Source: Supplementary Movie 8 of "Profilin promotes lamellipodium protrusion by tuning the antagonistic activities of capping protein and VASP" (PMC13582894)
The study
The authors use CRISPR/Cas9 to remove actin regulators, singly and in combination, from B16-F1 mouse melanoma cells. They examine lamellipodia (thin, actin-rich protrusions at the cell edge), filopodia and migration. Profilin 1 (Pfn1) binds actin monomers; the Ena/VASP family (Ena/VASP proteins VASP, Mena and Evl) helps elongate actin filaments.

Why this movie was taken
It compares random migration of four cell lines on laminin by low-magnification phase contrast. There is no fluorescent marker; grey levels and bright halos come from the optics. Four panels side by side, left to right: B16-F1 (parental wild type); EVM-KO#23.7.66 (lacking the three Ena/VASP proteins); Pfn1-KO#20 (lacking profilin 1); EVM+Pfn1-KO#19 (lacking all four proteins). The clock at lower right runs from 0 to 600 min; 121 frames, so about 5 min apart. Scale bar 100 µm (left panel).

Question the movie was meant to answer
How do cells of each line move and change shape over 10 hours, and do the lines differ?

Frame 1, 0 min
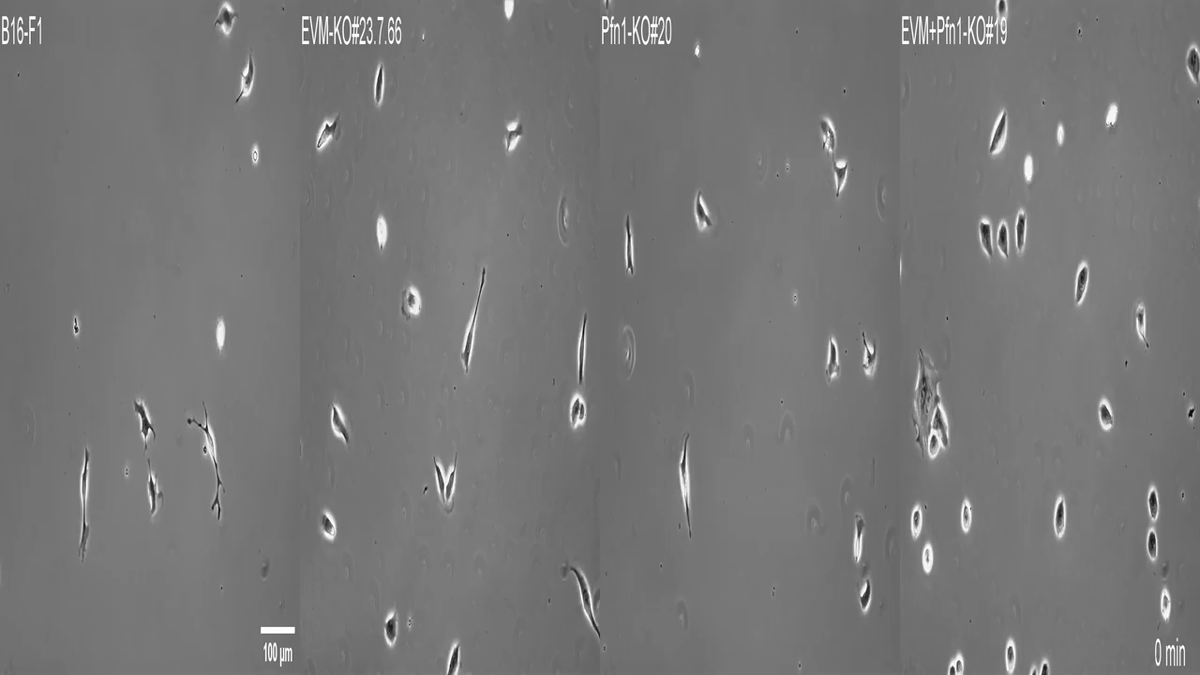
These are mouse melanoma cells crawling singly on laminin, which they grip through integrins. In such cells, Arp2/3-nucleated actin networks typically push out a lamellipodium, while adhesion and myosin contraction bring the rear forward. Profilin 1 keeps a pool of actin monomers ready for addition to growing filament ends, and Ena/VASP proteins gather at those ends, speeding elongation and delaying capping. Because they can bind profilin-actin, the two are often thought to work together. Removing each, then both, asks how far protrusion and migration depend on them separately and jointly.

At the start, all four lines have attached cells, so none of these proteins is strictly required for adhesion. Wild-type cells are mostly slender, some with branched processes. Cells lacking Ena/VASP range from compact to drawn out into long, thin extensions, and Pfn1-KO cells also include spindles and short, angular forms. Most cells lacking all four proteins are compact ovals with few long processes, apart from one broadly spread cell or cluster, suggesting weaker protrusion or spreading. The image looks stretched vertically, so the shared alignment need not be biological. Bright, rounded cells could be dividing, loosely attached or dying. Speed and persistence cannot yet be judged, and cells are few.

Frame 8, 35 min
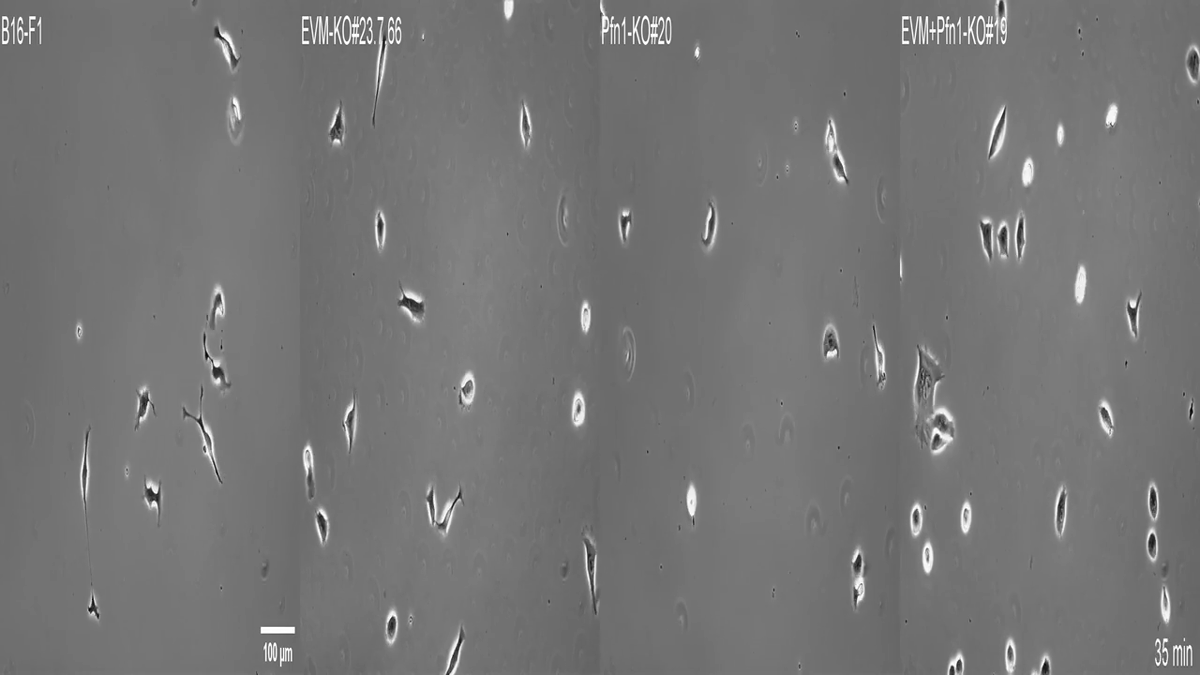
Three lines are now cycling through protrusion and retraction, while cells lacking all four proteins barely move. In the Ena/VASP knockout, one long cell edges forward at its broad end as its tail slowly shortens, then the tail collapses between 25 and 30 min. That timing fits myosin tension building until rear adhesions give way, so contraction and detachment evidently work without Ena/VASP. A bright, rounded neighbour flattens into a spindle. In the Pfn1 knockout, one spindle shortens early and another collapses into a bright, compact body by 35 min, through contraction or early mitosis.

In the wild type, the bright rounded cell becomes two bodies by 15 min and two outward-facing crescents by 20-25 min, probably daughters respreading after division. A long spindle sends a flat fan about 50 µm ahead while its body stays put, so the link between them thins to a thread: its front outruns its rear.

The quadruple-knockout cells mostly hold position. One rounds up and another grows a short forked process, so their edges are not completely inert. This supports weak protrusion, but 35 min is too short to establish migration rates.

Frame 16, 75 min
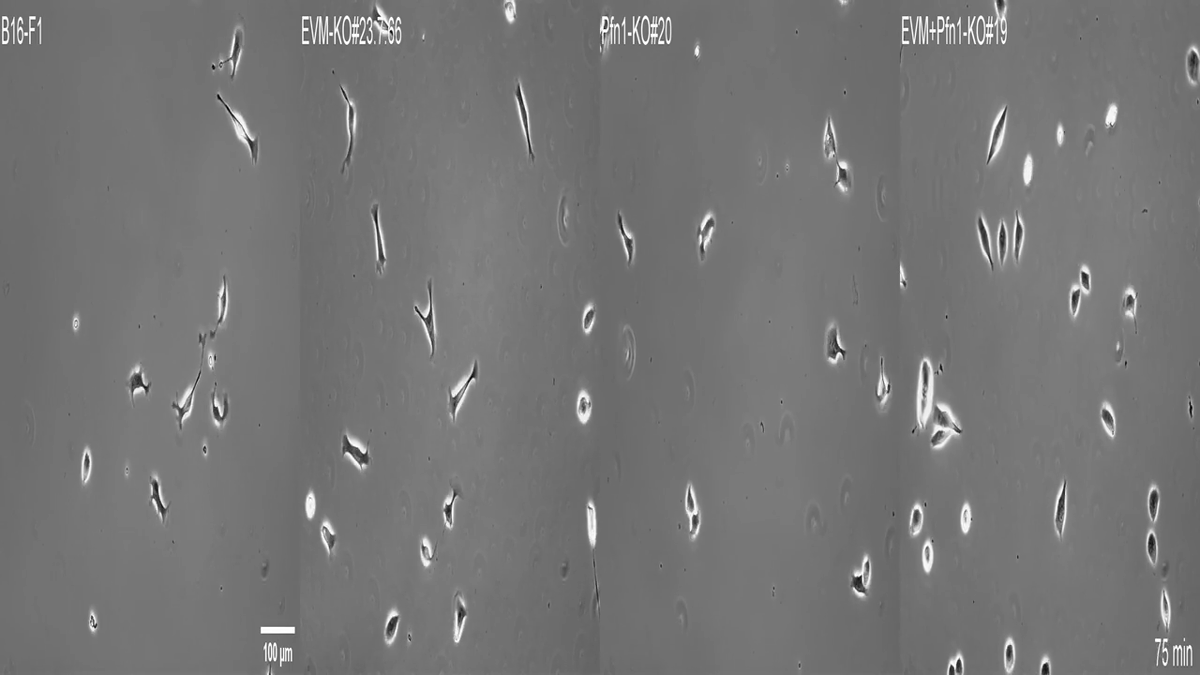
Cells lacking Ena/VASP remain the most visibly motile of the three mutants. One pulls out a long, thin process while its body moves away, then shortens it into a forked shape by 75 min; a trailing adhesion that holds under tension would explain this. Another broadens as it travels, and the V-shaped form resolves into two separate cells, so it was probably two touching cells or late daughters.

In the wild type, the thread joining the long spindle to its advanced fan gives way at about 40-50 min. The fan is stranded as a small adherent fragment and the body shortens into an oval by 70-75 min, so protrusion that its body cannot follow costs a cell part of its front.

In the Pfn1 knockout, the cell that collapsed earlier lengthens from 50 min and becomes two by 60-65 min, so that was probably mitotic rounding, and cytokinesis proceeds without profilin 1. Its neighbours elongate and shorten but mostly stay near their starting places.

Among quadruple-knockout cells, one bright, rounded cell becomes two by 50 min, apparently dividing too. The broadly spread cell contracts into a bright oval between 60 and 70 min, through mitotic rounding or loss of adhesion. Most others hold position, reinforcing the idea of weak protrusion rather than lost contractility.

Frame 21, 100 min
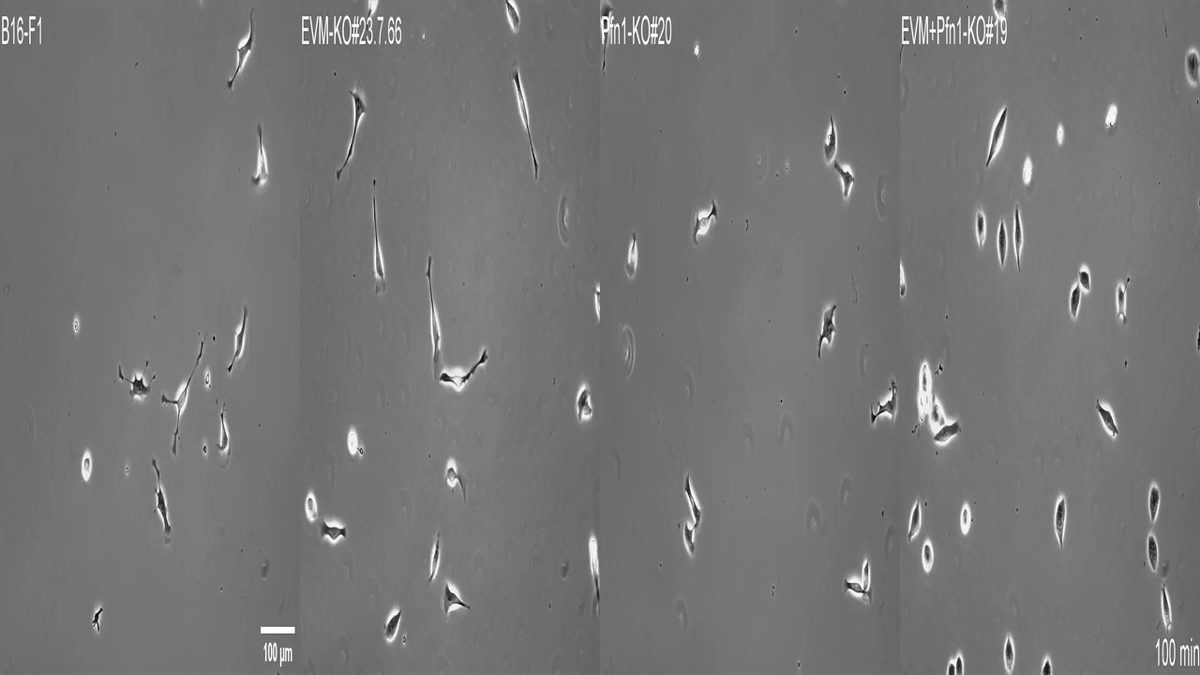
Wild-type and Ena/VASP-knockout cells keep converting protrusion and rear release into net movement. One wild-type spindle pulls in its long tail, becomes a bright, compact body by 85 min, and re-extends at a shifted position by 95-100 min. That order fits tension freeing the rear before the edge re-spreads. Another wild-type cell sprouts several thin processes while its body stays put.

In the Ena/VASP knockout, the forked cell drops one branch by 80 min, as if one front outcompeted the other, and lengthens toward a neighbour. The neighbour meanwhile bends into a wide V, with one arm turned toward the approaching tip; by 95-100 min they appear to touch. A broad cell narrows, then rounds by 95 min with a short tail left, through contraction or early mitosis.

Pfn1-KO cells mostly reshape with modest shifts; one spindle shortens into a bright, compact form. Among quadruple knockouts, one spindle shortens into an oval by 95 min, but most bodies barely move, so contraction still looks less impaired than protrusion.

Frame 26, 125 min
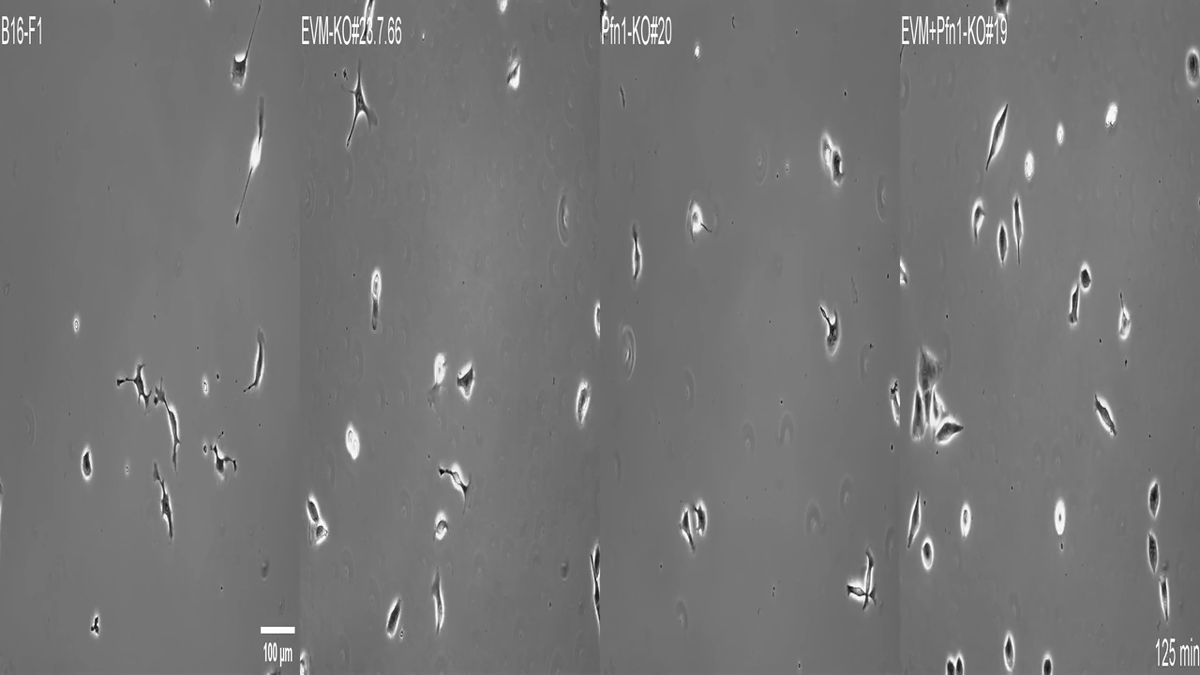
Without Ena/VASP, tension still builds along drawn-out tails until they give way. Three long cells creep or shorten gradually, then all snap into compact bodies between 120 and 125 min. Their near-synchrony may be chance or a shared disturbance. The neighbours that met form no lasting link: the V-shaped cell contracts and separates by about 110-115 min, before the other's tail collapses.

Wild-type cells keep remodelling: one extends a thin process far from its body, another advances while trailing a long tail, and the branched cell retracts its longest arm. In the Pfn1 knockout, one of two adjoining cells extends a process, then pulls it back by 115 min, again with little net travel.

In the quadruple knockout, the bright oval in the cluster opens out from 110 min into a broad, flat cell beside a narrower one, probably daughters respreading, which favours mitotic rounding earlier. These cells can therefore still spread substantially; their deficit looks more like sustained, directional protrusion. A spindle nearby rounds up by 120 min, while most others stay put.

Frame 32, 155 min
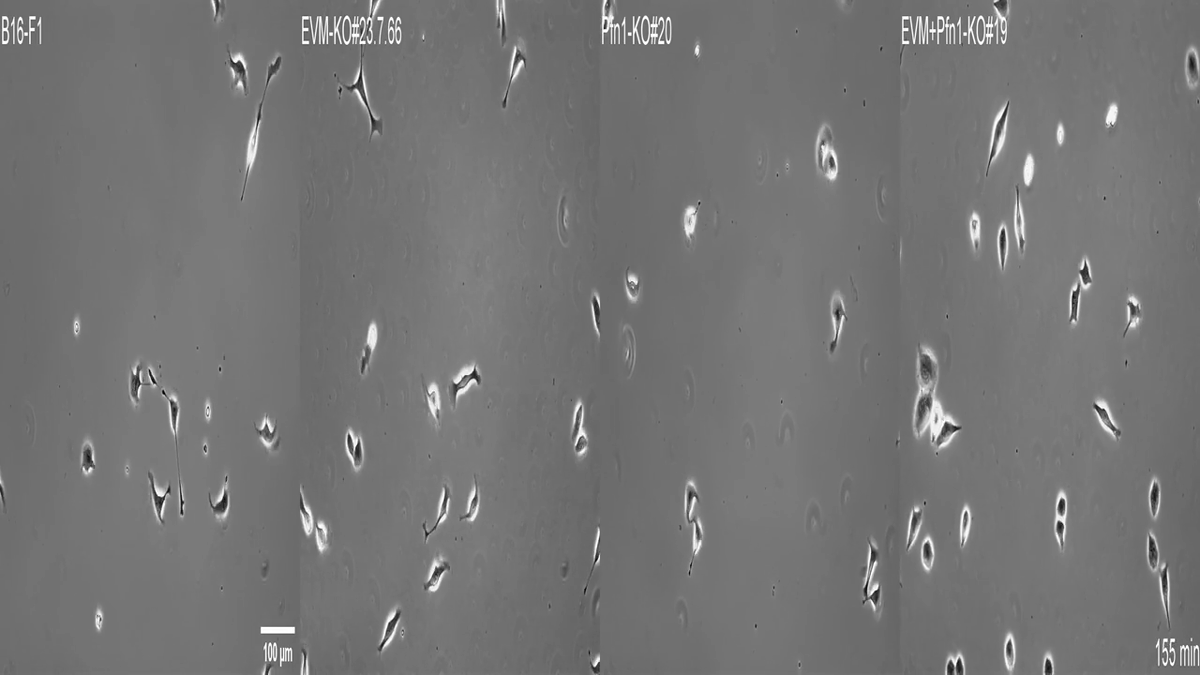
Rear contraction in several wild-type cells is now followed by broad spreading. One long cell pulls in by about 140 min and becomes a compact crescent well away from its start, while two elongated or branched neighbours also turn crescent-shaped, as expected if one wide front replaces competing processes.

Without Ena/VASP, tail collapse proves reversible: compact cells re-elongate within about 30 min, one into a forked spindle, another with broad ends. They can evidently rebuild protrusions and adhesions without these proteins. A bright oval resolves into two touching cells by 130 min, probably a division.

Pfn1-KO cells still mainly rearrange: a spindle contracts into a compact body with a modest shift, and two adjoining cells realign end to end while extending a thin process.

In the quadruple knockout, another rounded cell elongates at 135-140 min, then becomes two by about 150 min. The apparent daughters remain together, and most neighbours barely move, strengthening the contrast between working cytokinesis and poor migration.

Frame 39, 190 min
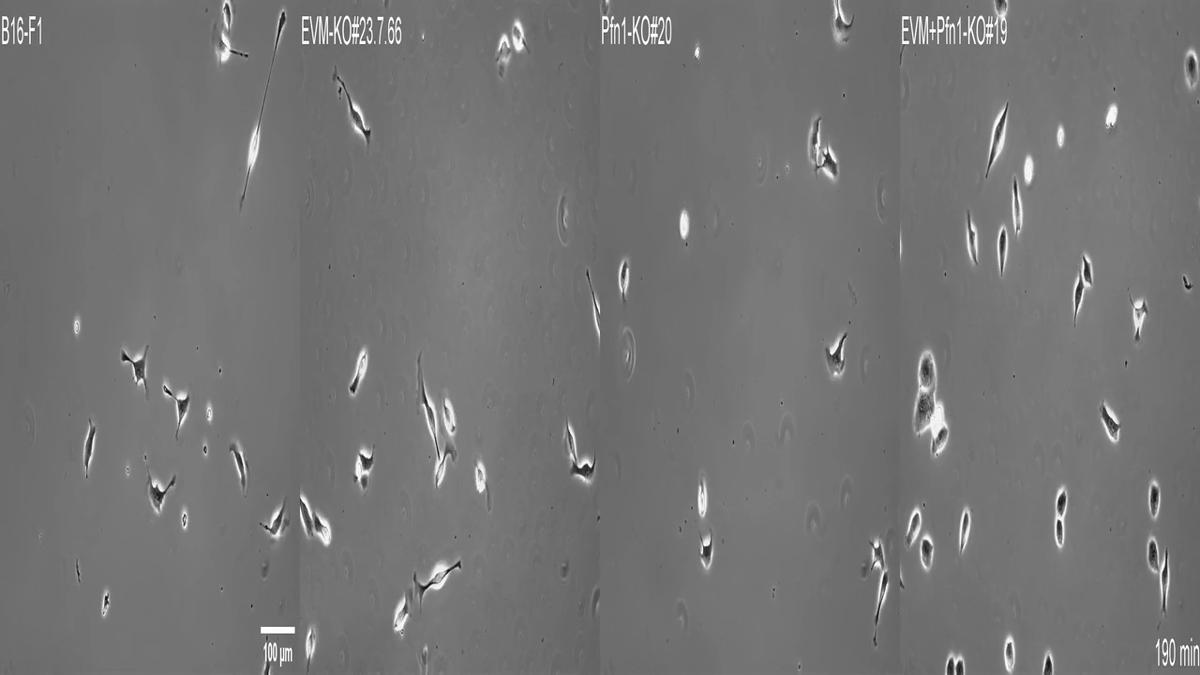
Wild-type cells now show what a single broad front achieves. One crescent-shaped cell travels steadily in one direction from 155 to 190 min, about 90 µm and well over its own front-to-back length, largely keeping its shape, so protrusion and rear retraction appear matched. Another crescent narrows into a spindle as it shifts, showing that this polarity is not permanent. A third cell pays for a mismatch: the thread to its outlying end breaks at about 155-160 min, and the severed piece creeps a little further before rounding by 180 min, so it briefly keeps some motility without the cell body.

Without Ena/VASP, cells still extend vigorously but often as long spindles: one compact cell draws out several-fold by 180 min, while a forked neighbour moves in and touches it, then pulls in its trailing process. Two nearby cells contract into bright ovals.

In the Pfn1 knockout, an end-to-end pair separates as its thin process retracts, and a lone cell extends, then rounds up by 185 min, through early mitosis or weakened adhesion.

Among quadruple knockouts, one oval stretches into a spindle and a cluster cell contracts, yet the apparent daughters remain paired and most bodies stay put: shape change with little displacement.

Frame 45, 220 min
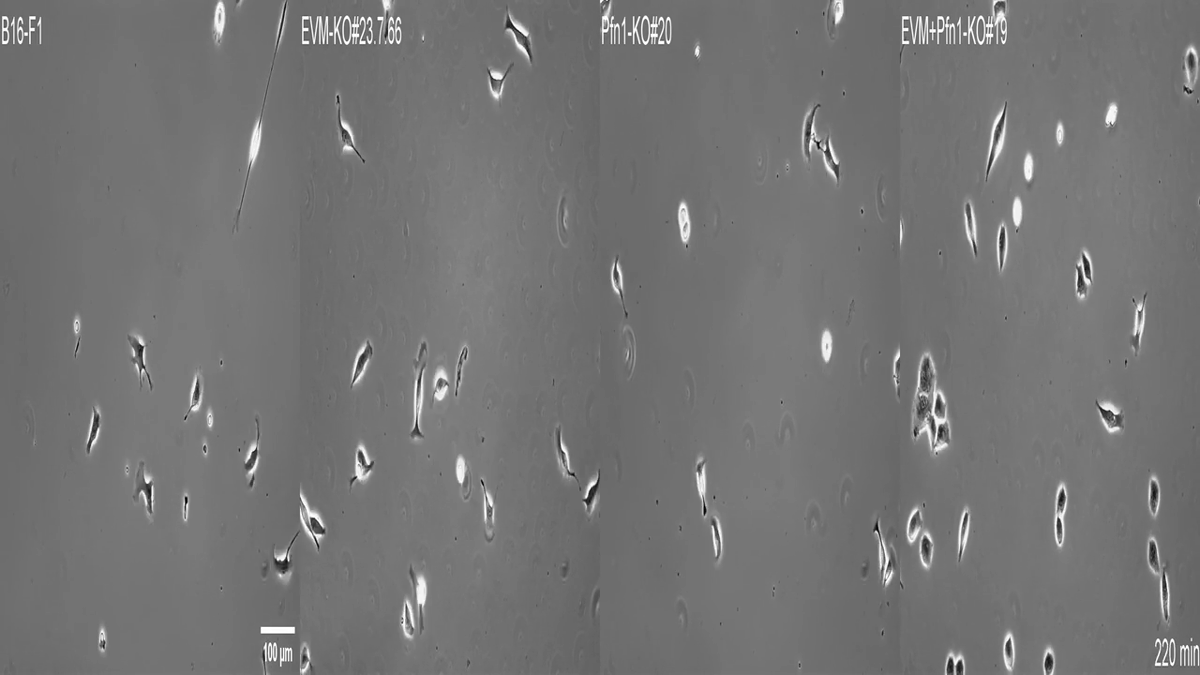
Front choice and rear release still drive shape change in Ena/VASP-knockout cells. One compact cell builds a broad, flat front and advances about a body length, drawing a thin tail behind it, so these proteins are not strictly required for a wide leading edge. The touching pair parts by 205 min, and one partner rounds into a bright oval while keeping a flat fan at one side. The long branched cell holds its shape until 210 min, then collapses abruptly, again suggesting adhesions failing under tension. A slender object sweeping through this panel moves too fast to be crawling; it is probably a drifting, detached cell.

Wild-type crescents narrow or sprout processes as they shift, so their broad fronts remain temporary. The longest cell lengthens at both ends with little body movement, as opposed fronts would predict.

In the Pfn1 knockout, the cell that rounded by 185 min lengthens from 210 min and shows two lobes by 220 min, so it was probably in mitosis. Another broadens into a crescent without travelling far, while an angular cell rounds up by 215-220 min.

Among quadruple knockouts, a spindle rounds up and the cluster's contracted cell opens out, but most cells stay in place.

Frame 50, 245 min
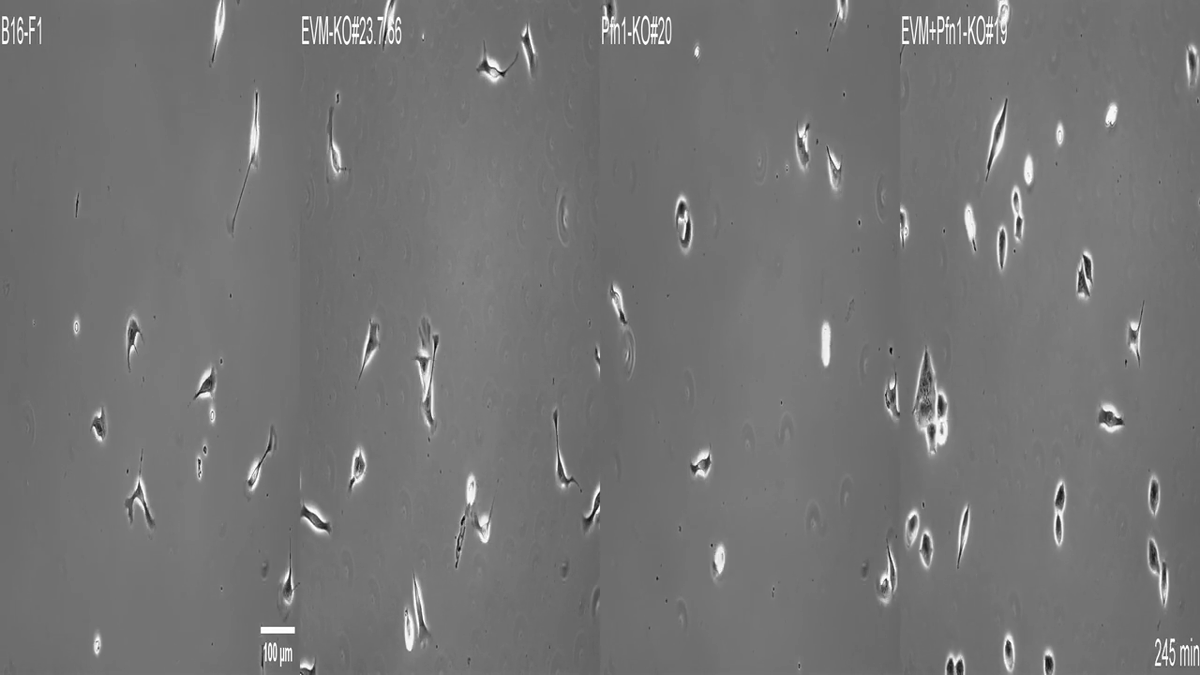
Mitotic shape changes and migratory ones now run side by side in the mutants. In the quadruple knockout, a bright oval elongates by about 230 min and becomes two bodies by 240-245 min, another probable division, while a neighbouring spindle rounds up. One cell pushes out a thin process, yet most bodies stay put.

In the Pfn1 knockout, the two-lobed cell is two distinct bodies by 225-230 min, and both flatten into curved shapes while still touching. A second bright, rounded cell lengthens at 240-245 min, possibly entering anaphase. One spindle collapses to a compact body by 225 min and another rounds up by 245 min; the adjoining pair at the top separates with little travel.

Ena/VASP-knockout cells remain active: one compact cell reaches a long spindle, elongates alongside it by 235 min and slides past with a broad leading end, as the first cell's forked end pulls in. The beaded, slender body passing nearby probably drifts rather than crawls.

The longest wild-type cell retracts one of its opposed processes after 225 min but keeps the other, so one anchor apparently yielded first.

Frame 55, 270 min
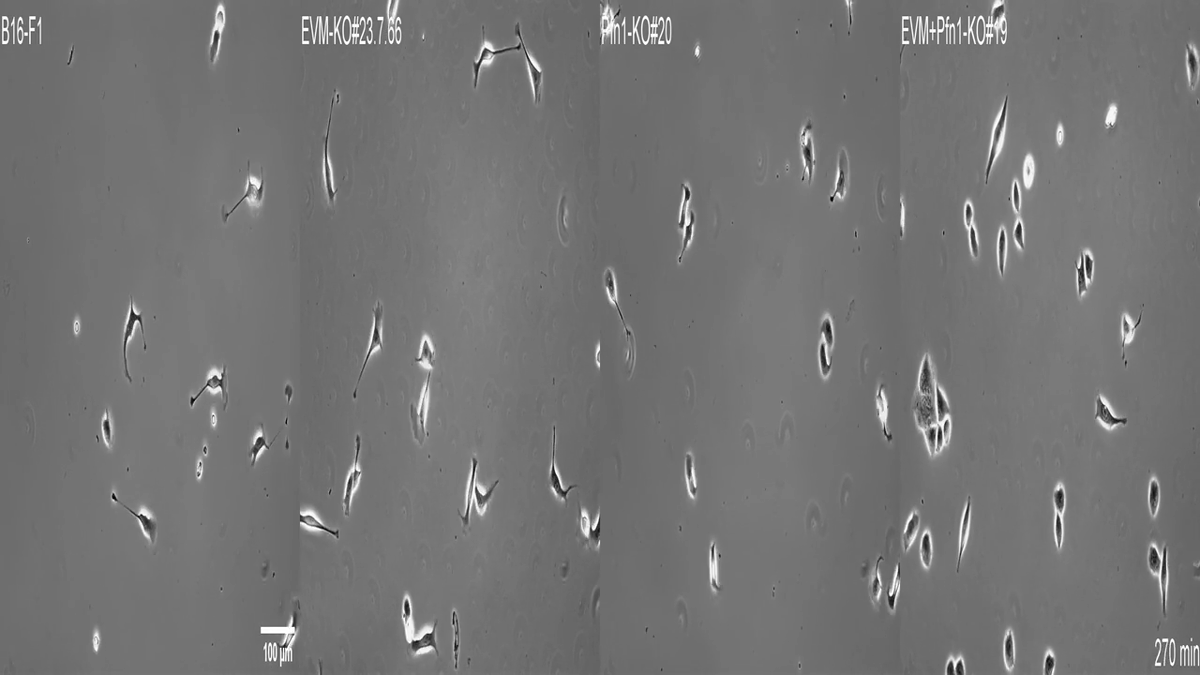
Cytokinesis continues in all three mutants. The lengthened Pfn1-KO cell, suspected of entering anaphase, becomes two bodies by 250 min, and they stay together. In the quadruple knockout, a bright oval resolves into two cells by about 260 min, again without separating far. Without Ena/VASP, a bright oval lengthens at 260-265 min and becomes two touching bodies by 270 min.

Other Pfn1-KO cells still change shape more than they travel. One widens, rounds by 260 min, then re-elongates with a modest shift, while another draws out a thin process.

Also without Ena/VASP, the sliding cell keeps its broad leading end and withdraws its long trailing arm between 255 and 260 min, coupling protrusion to rear release. Another bright oval spreads out processes, and the upper V-shaped cell extends a process that again appears to touch its neighbour.

In the wild type, the long-tailed cell contracts toward its tail, whose tip barely moves, so adhesion at the body end probably yielded first. The branched cell loses competing arms and becomes a single-tailed, displaced cell.

